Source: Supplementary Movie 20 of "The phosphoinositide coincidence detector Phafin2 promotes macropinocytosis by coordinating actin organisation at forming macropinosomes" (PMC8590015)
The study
The authors examine Phafin2, a protein with two lipid-binding domains (PH and FYVE), and its role in macropinocytosis, the uptake of extracellular fluid into large vesicles, in cultured human cells. They use live imaging, mutant and truncated forms of the protein, and knockout cells.

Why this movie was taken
It belongs to experiments on the effect of overexpressing Phafin2 lacking its acidic C-terminal tail (Phafin2ΔC). It films a cell with a high level of the protein. The movie's description says only "Phafin2"; the main text says Phafin2ΔC. The cells are most likely hTERT-RPE1 (human retinal pigment epithelium), though the description does not name the line. There is one panel and one colour: green, most likely the GFP tag on Phafin2ΔC, so brightness shows where the protein is and how much there is. Actin is not shown. Images were taken every 5 s (121 frames in the file); no clock is printed. Scale bar 10 µm. Whether growth factor (HGF) was added is not stated for this movie.

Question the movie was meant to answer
What do the shape, edge and movement of a cell with a high level of this protein look like over time, and where is the green signal?

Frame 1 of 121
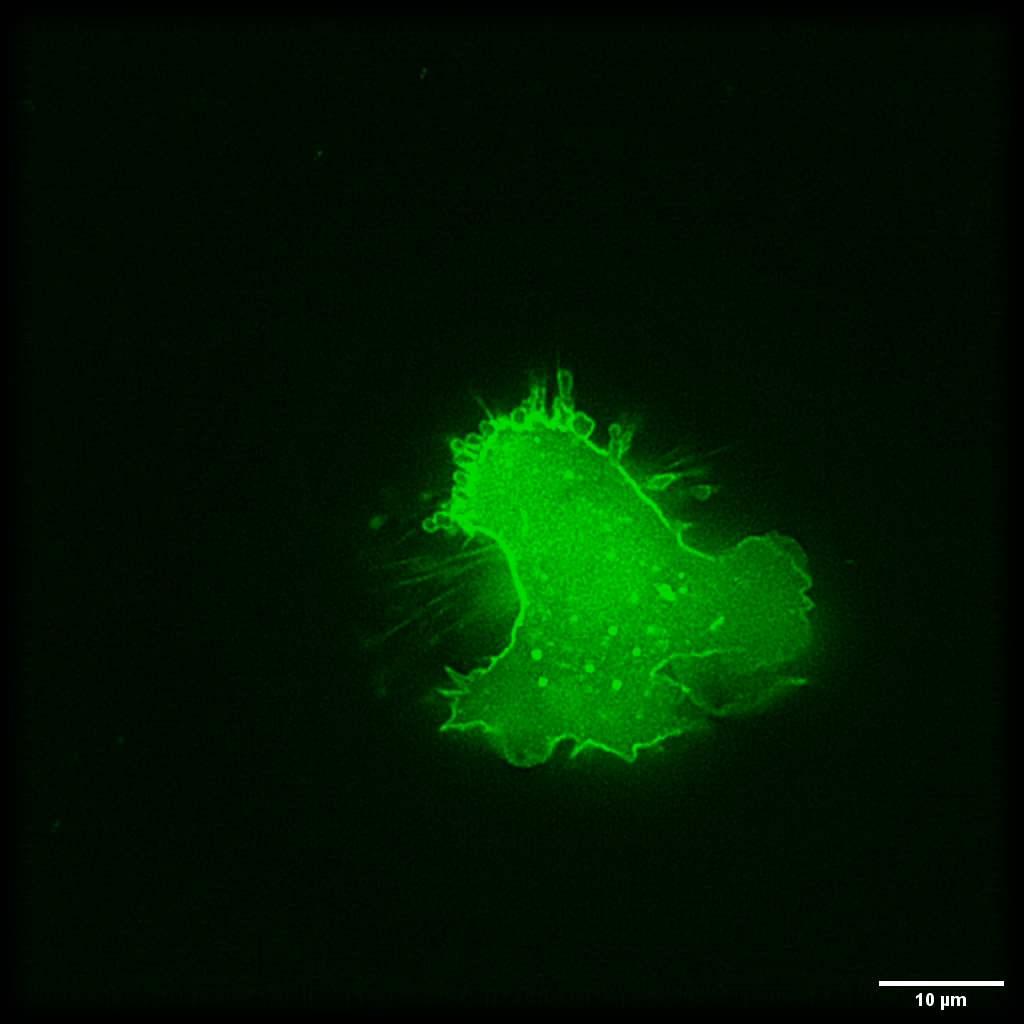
Phafin2 normally helps a newly swallowed macropinosome get through the cell's outer actin layer. After a ruffle folds over and seals in fluid, the vesicle has to shed or slip past cortical actin before it matures into an endosome. In published work the FYVE domain binds PtdIns3P on endosomes, the PH domain also reads PtdIns4P, and the acidic tail holds the PH domain off the membrane (PMC9324892). This experiment asks what happens to the cell's shape and edge when a form probably lacking that tail is abundant.

Here the protein fills the cytosol and lines the plasma membrane as a sharp rim. Full-length Phafin2 at ordinary levels mainly marks vesicles, so the rim fits a PH domain freed to bind plasma-membrane lipid, probably PtdIns4P, although sheer abundance could contribute. The compact spots inside, up to about 1 µm, are probably endosomes or small macropinosomes, though protein aggregates could look similar.

The cell is only about 30 µm across and looks polarised. One end bears a crowd of small round protrusions outlined by Phafin2, resembling blebs, where membrane bulges away from a weakened or contracting cortex. The opposite side spreads into broad, ruffle-like lobes. Thin fibres radiating beyond the concave flanks look like retraction fibres, suggesting that the cell has recently pulled back from ground it once covered. Whether the blebs cycle and the lobes advance needs later frames.

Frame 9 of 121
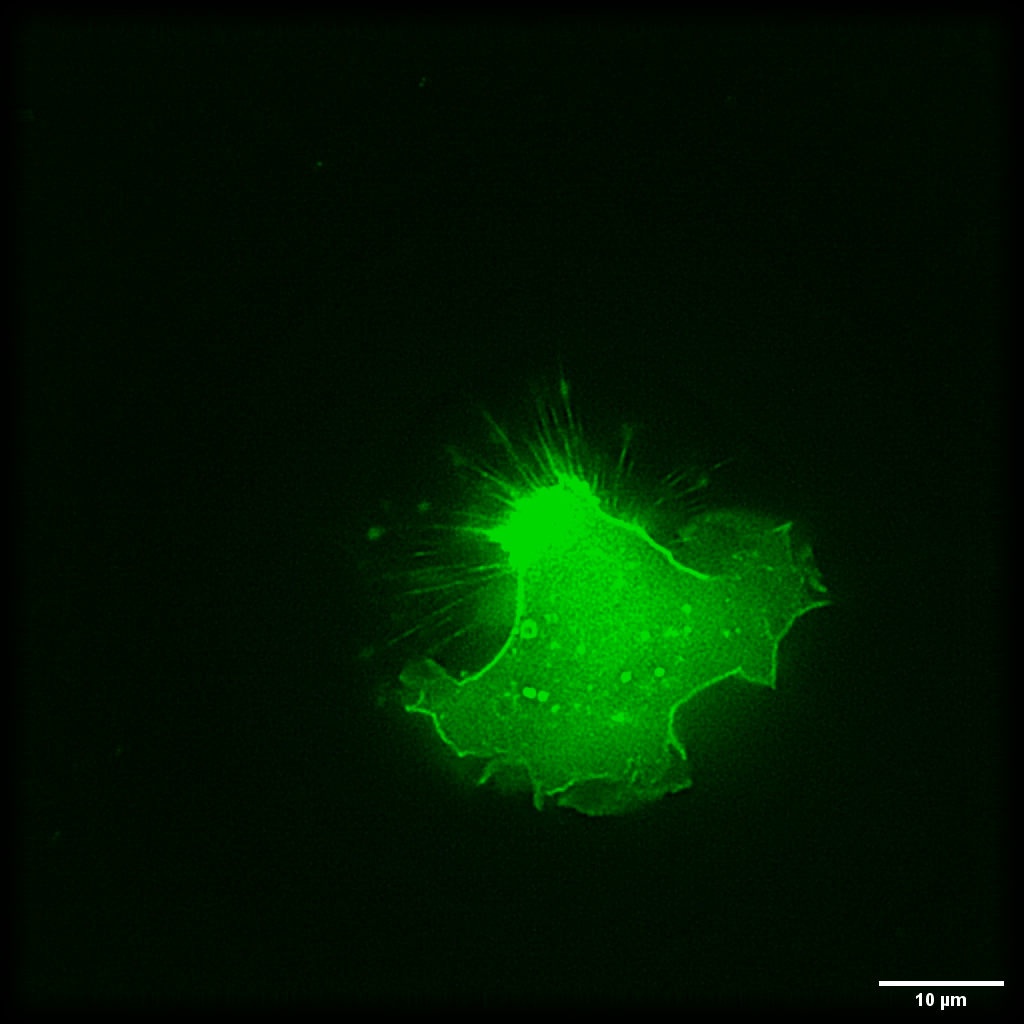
The cell is pulling in its rear while pushing its opposite side outward, as a migrating cell does. In about 40 s the bleb-bearing end retracts roughly 5 µm and narrows, probably by actomyosin contraction as adhesions release; neither is labelled here. The rounded protrusions mostly disappear during retraction, leaving a fan of thin fibres, some beaded, still attached to the ground behind. This favours excess membrane being drawn out at the rear over blebs that refill in place. Phafin2 becomes very bright there, probably because the retracting end is thicker and its membrane folds together, though recruitment cannot be excluded.

The front advances unevenly: thin sheets extend at the far edge, while the sheet between the two lobes withdraws and leaves a concave edge.

Hollow Phafin2-lined vesicles, 1–2 µm wide, now appear. One near the leading side fades; another near the concave flank becomes a distinct ring. They look like macropinosomes, but their closure from ruffles is not seen.

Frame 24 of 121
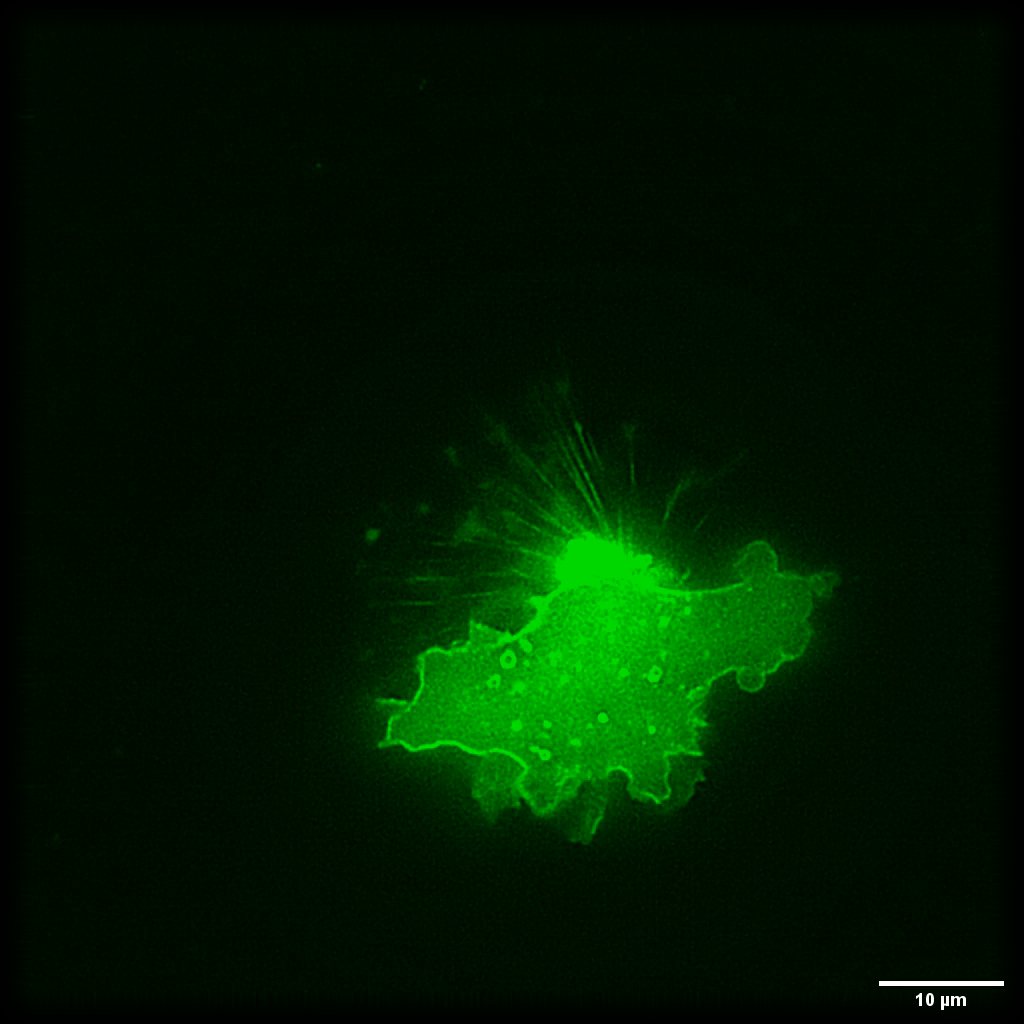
The cell keeps hauling its rear forward, but its front gains little ground, so it becomes shorter along the direction of travel and wider across it. Over about 75 s the bright rear mass moves roughly 5 µm, slower than before, while the fibres stay anchored and stretch behind it. That fits contraction pulling against lingering adhesions.

The leading margin is restless: thin sheets spread, fold and withdraw within tens of seconds, with new ones appearing beside them. This resembles ruffling driven by actin that gains poor traction. Phafin2 is dim in these sheets, as expected where there is little cytoplasm, and brighter along the body edge. One side lobe replaces its broad sheet with small rounded bulges, and similar knobs appear beside the rear, so blebbing may not have ended. The opposite lobe pushes a jagged edge into its formerly concave flank.

The ring near that flank persists throughout, and another on the opposite side becomes clear and lasts about 50 s. Such stable Phafin2 coats suit maturing macropinosomes, although cargo is not labelled.

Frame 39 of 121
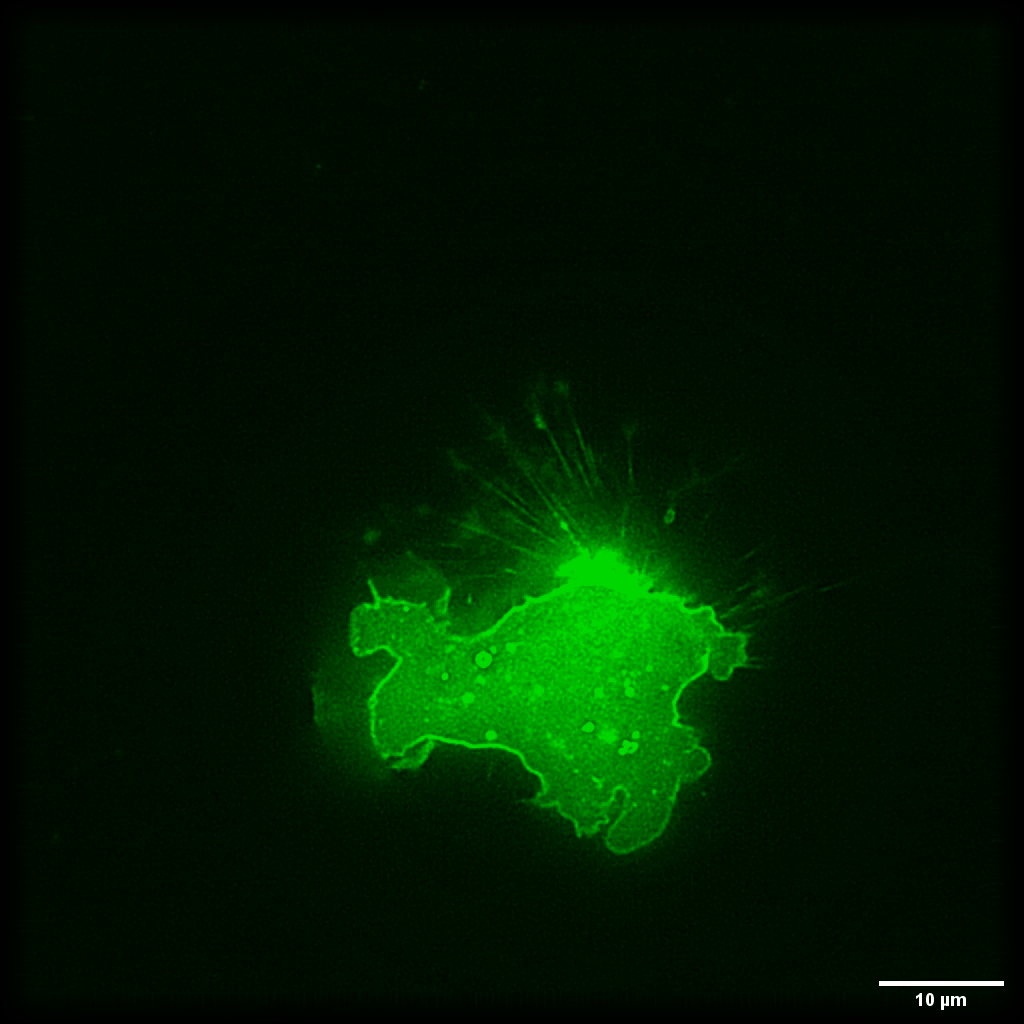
The cell now withdraws one side lobe while spreading the other, so its outline shifts sideways rather than simply lengthening forward. The lobe that had begun to bulge draws in by about 7 µm in 75 s. On the way its tip crumples into a cluster of small Phafin2-lined knobs, which are mostly gone by the end, leaving thin fibres on the vacated ground. The rear went through the same sequence, which supports contraction gathering slack membrane while some adhesions hold on. The rear mass itself hardly moves now, but flattens and shrinks.

The opposite lobe throws out dim thin sheets and fills a new rounded extension. At the front, the fluctuating sheets give way to a thicker, cytoplasm-filled lobe, though its furthest reach barely changes.

The vesicle near the concave flank persists, but its interior now looks brighter, perhaps from Phafin2-coated membrane above or below focus. Several small vesicles cluster behind the front lobe; whether they are docking or fusing is unclear.

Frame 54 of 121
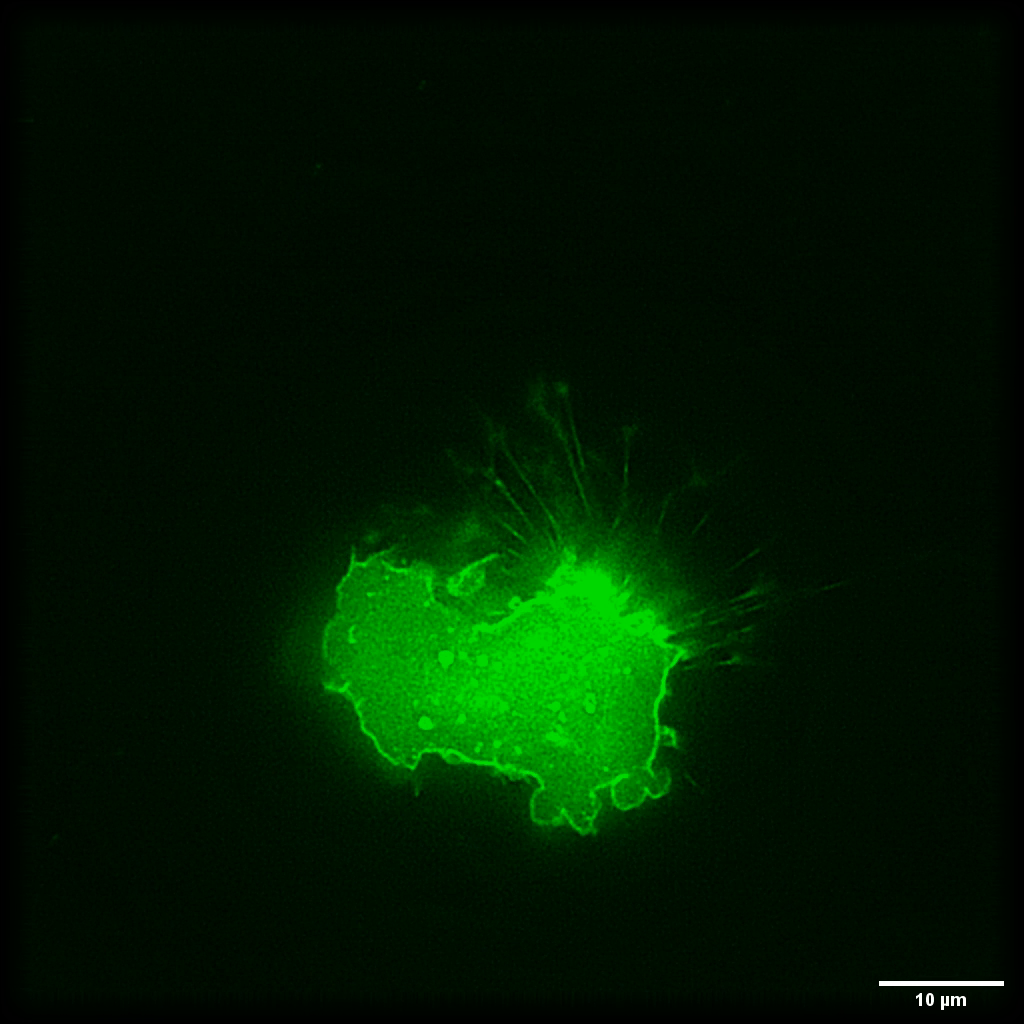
The cell is turning its advance sideways: the spreading lobe becomes the main leading side while the former front is pulled in. That lobe fills its notch and pushes its outer edge out by about 4 µm in 75 s, as the opposite flank finishes retracting and leaves fibres behind. The thick front lobe therefore did not last. It breaks into rounded, Phafin2-lined bulges that appear and shrink within tens of seconds. They form on an edge that gains no ground, so local blebbing is now likelier than I first suggested; actin markers would be needed to tell them from small ruffles.

Between the new lobe and the rear, a thin sheet spreads, collapses into an upright fold and ends as a leaf-shaped loop. This is probably a folding ruffle, but sealing into a macropinosome is not visible.

Two large Phafin2-positive vesicles drift about 3 µm toward the advancing lobe, perhaps carried by cytoplasm. They now look filled rather than ringed, so Phafin2 clearly stays on or in them.

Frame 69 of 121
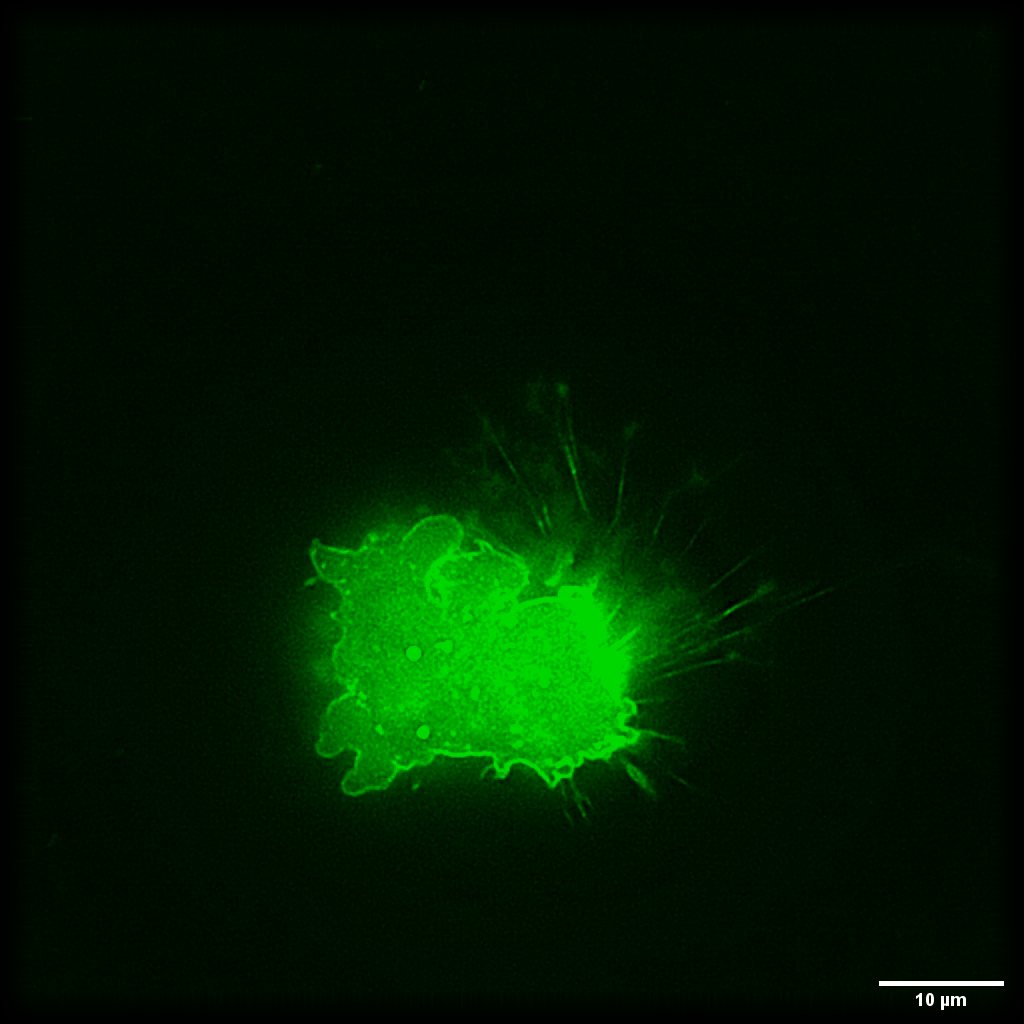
The cell keeps travelling sideways: it pulls in its former front and flank while its leading side gains ground through lobe after lobe. In 75 s the leading edge advances on average about 4 µm nearest the old concave flank and hardly at all at its far corner, while the trailing side draws in 2–4 µm. The body therefore shifts nearly 3 µm, and its spread area falls by only a few per cent. The knobs on the trailing side collapse and new fibres stay behind. Phafin2 becomes bright along most of this side, where the cell body is probably thickening.

On the leading side, a smooth, cytoplasm-filled lobe swells about 3.5 µm within 5 s as the edge beside it pulls in, then starts to shrink within the next 5 s. Other lobes soon emerge on either side. That speed and roundness suggest pressure-driven blebbing, although rapid actin-driven spreading remains possible. Each lobe is brief, but the edge does not fall all the way back, as in bleb-assisted, amoeboid-like movement.

The leaf-shaped loop widens and joins the body as a lobe with cytosol-like Phafin2 inside, so it was probably a protrusion, not a macropinosome forming from a folded ruffle.

The two large Phafin2-positive vesicles persist, still looking filled. This could mean internal membrane or aggregated protein, but their signal reaches the display maximum, which could hide a small lumen.

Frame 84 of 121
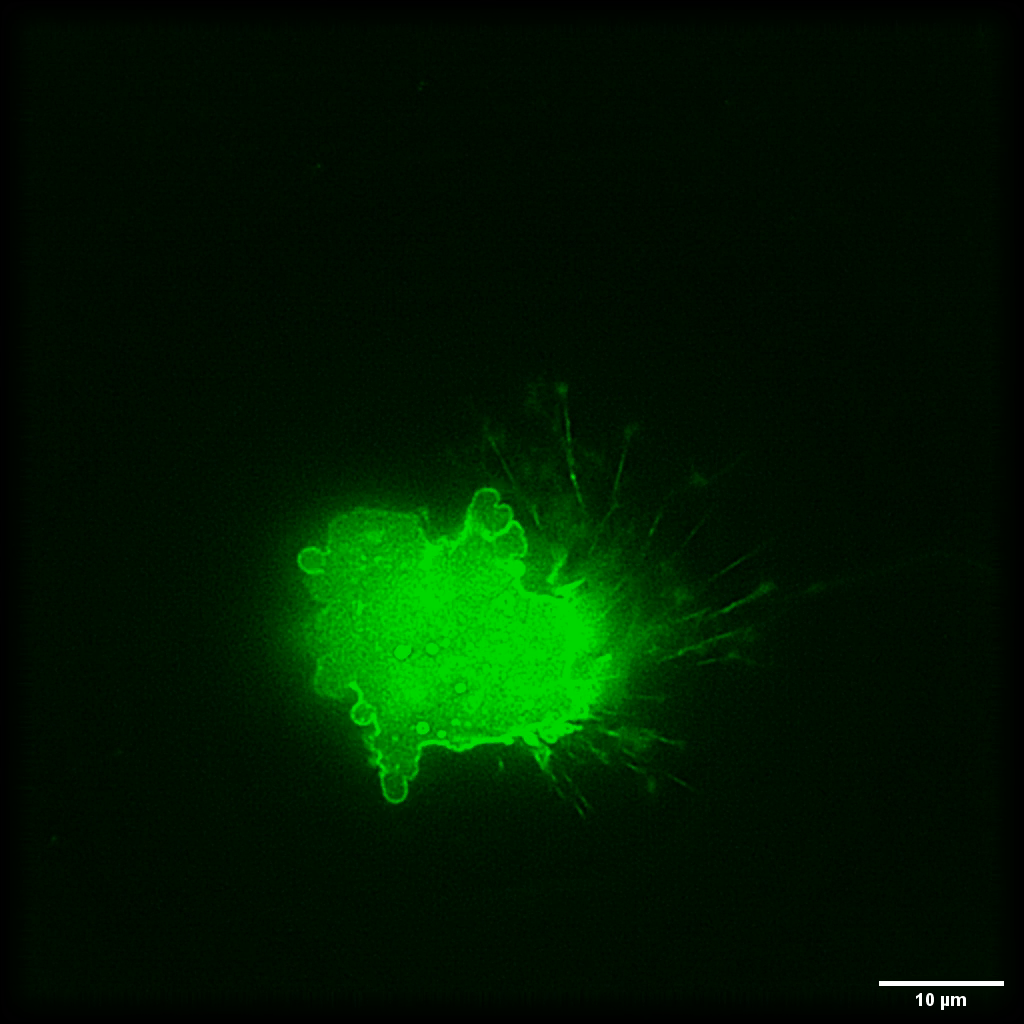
The cell is now blebbing over much of its non-trailing margin while its rear keeps contracting, and the body still creeps about 2 µm toward the blebbing side in 75 s. Within about 10 s a smooth lobe swells roughly 4 µm from the leading side. Over the next tens of seconds it gives way to paired bulges, then to smaller knobs about 2 µm wide, as others rise nearby. Repeated swelling and collapse strengthens the case for pressure-driven blebbing. Averaged over these cycles, the part of this edge nearest the old concave flank ends about 2 µm further out, half the gain of the previous interval, and its far corner gains almost nothing. Phafin2 lines most bulges and fills them more dimly than the body, so membrane and cytosol both enter; actin is unseen, so cortex detachment remains inferred.

The rear draws in another 2–3 µm, leaving fibres anchored, and Phafin2 brightens through the cell body while the cell's total signal stays nearly constant, most simply because the body is thickening.

The two large vesicles persist but now move less than 1 µm, so the interior no longer shifts with the edge as it did before. An elongated neighbour of one gives way to a rounder body, perhaps by relaxing into a sphere, though fusion or a focus change is possible.

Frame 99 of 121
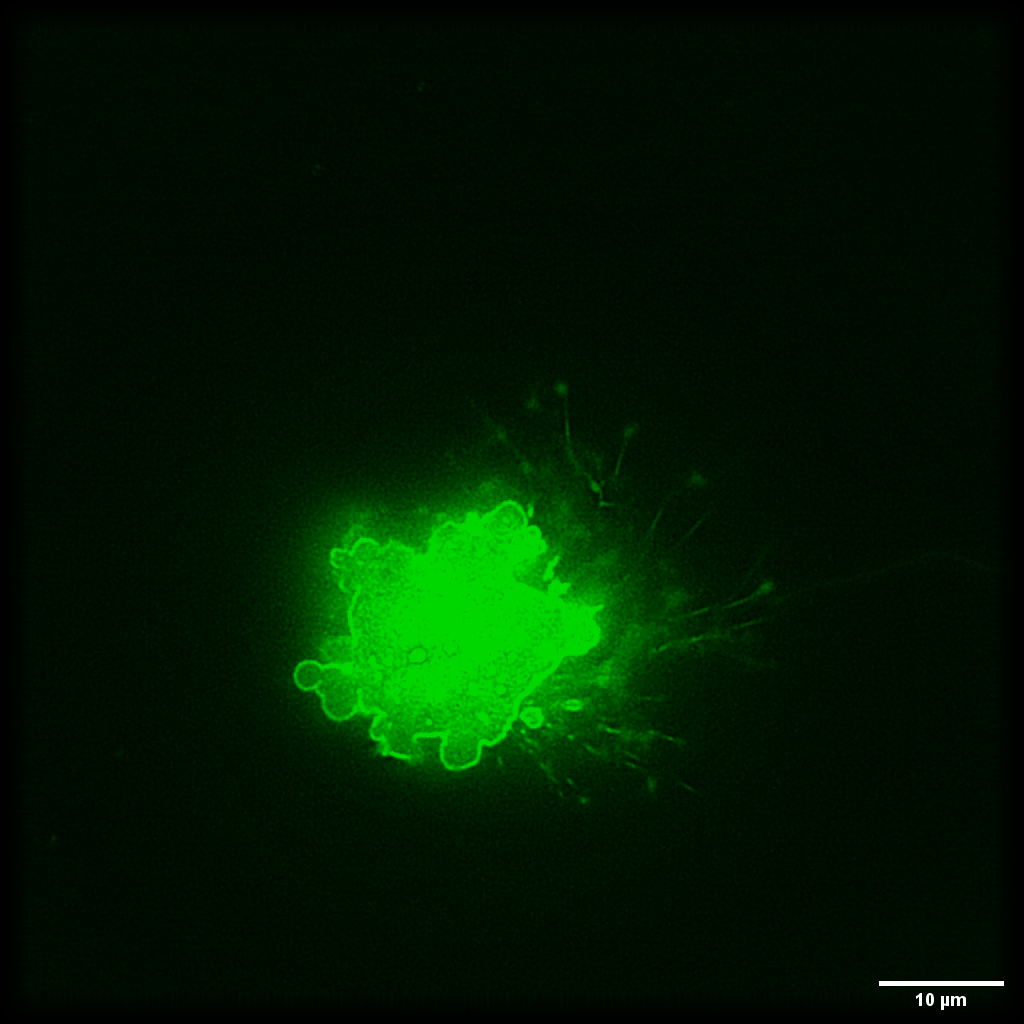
The cell is losing its front–rear organisation and its movement stalls: the body's centre shifts less than 1 µm in 75 s, and the blebbing edge that had been advancing gives back about 1.5 µm. Meanwhile the corner between the rear and the once-smooth flank draws in about 4 µm, and bulges now form along that flank too. Phafin2-lined lobes 3–5 µm wide rise and give way to others within 10–15 s. One large lobe crumples into small knobs within about 10 s, and elsewhere a small round bulge sits on a larger one, as if pressure escaped through a newly weakened patch of cortex. Near the end even the rear bulges: a bright, cytoplasm-filled swelling pushes out about 2 µm within 5 s where the edge had only been retracting. Contraction squeezing cytosol into weak sites would explain both the compact body and the blebs, though actin and myosin remain unseen.

Two retraction fibres now meet in a V at a bright node, probably pulled together as the edge withdrew. Small Phafin2-lined loops are left beside the rear; whether they are severed or still tethered is unclear.

Fewer internal vesicles can be distinguished, but the brighter, thicker body may simply mask them. No macropinosome formation is visible.

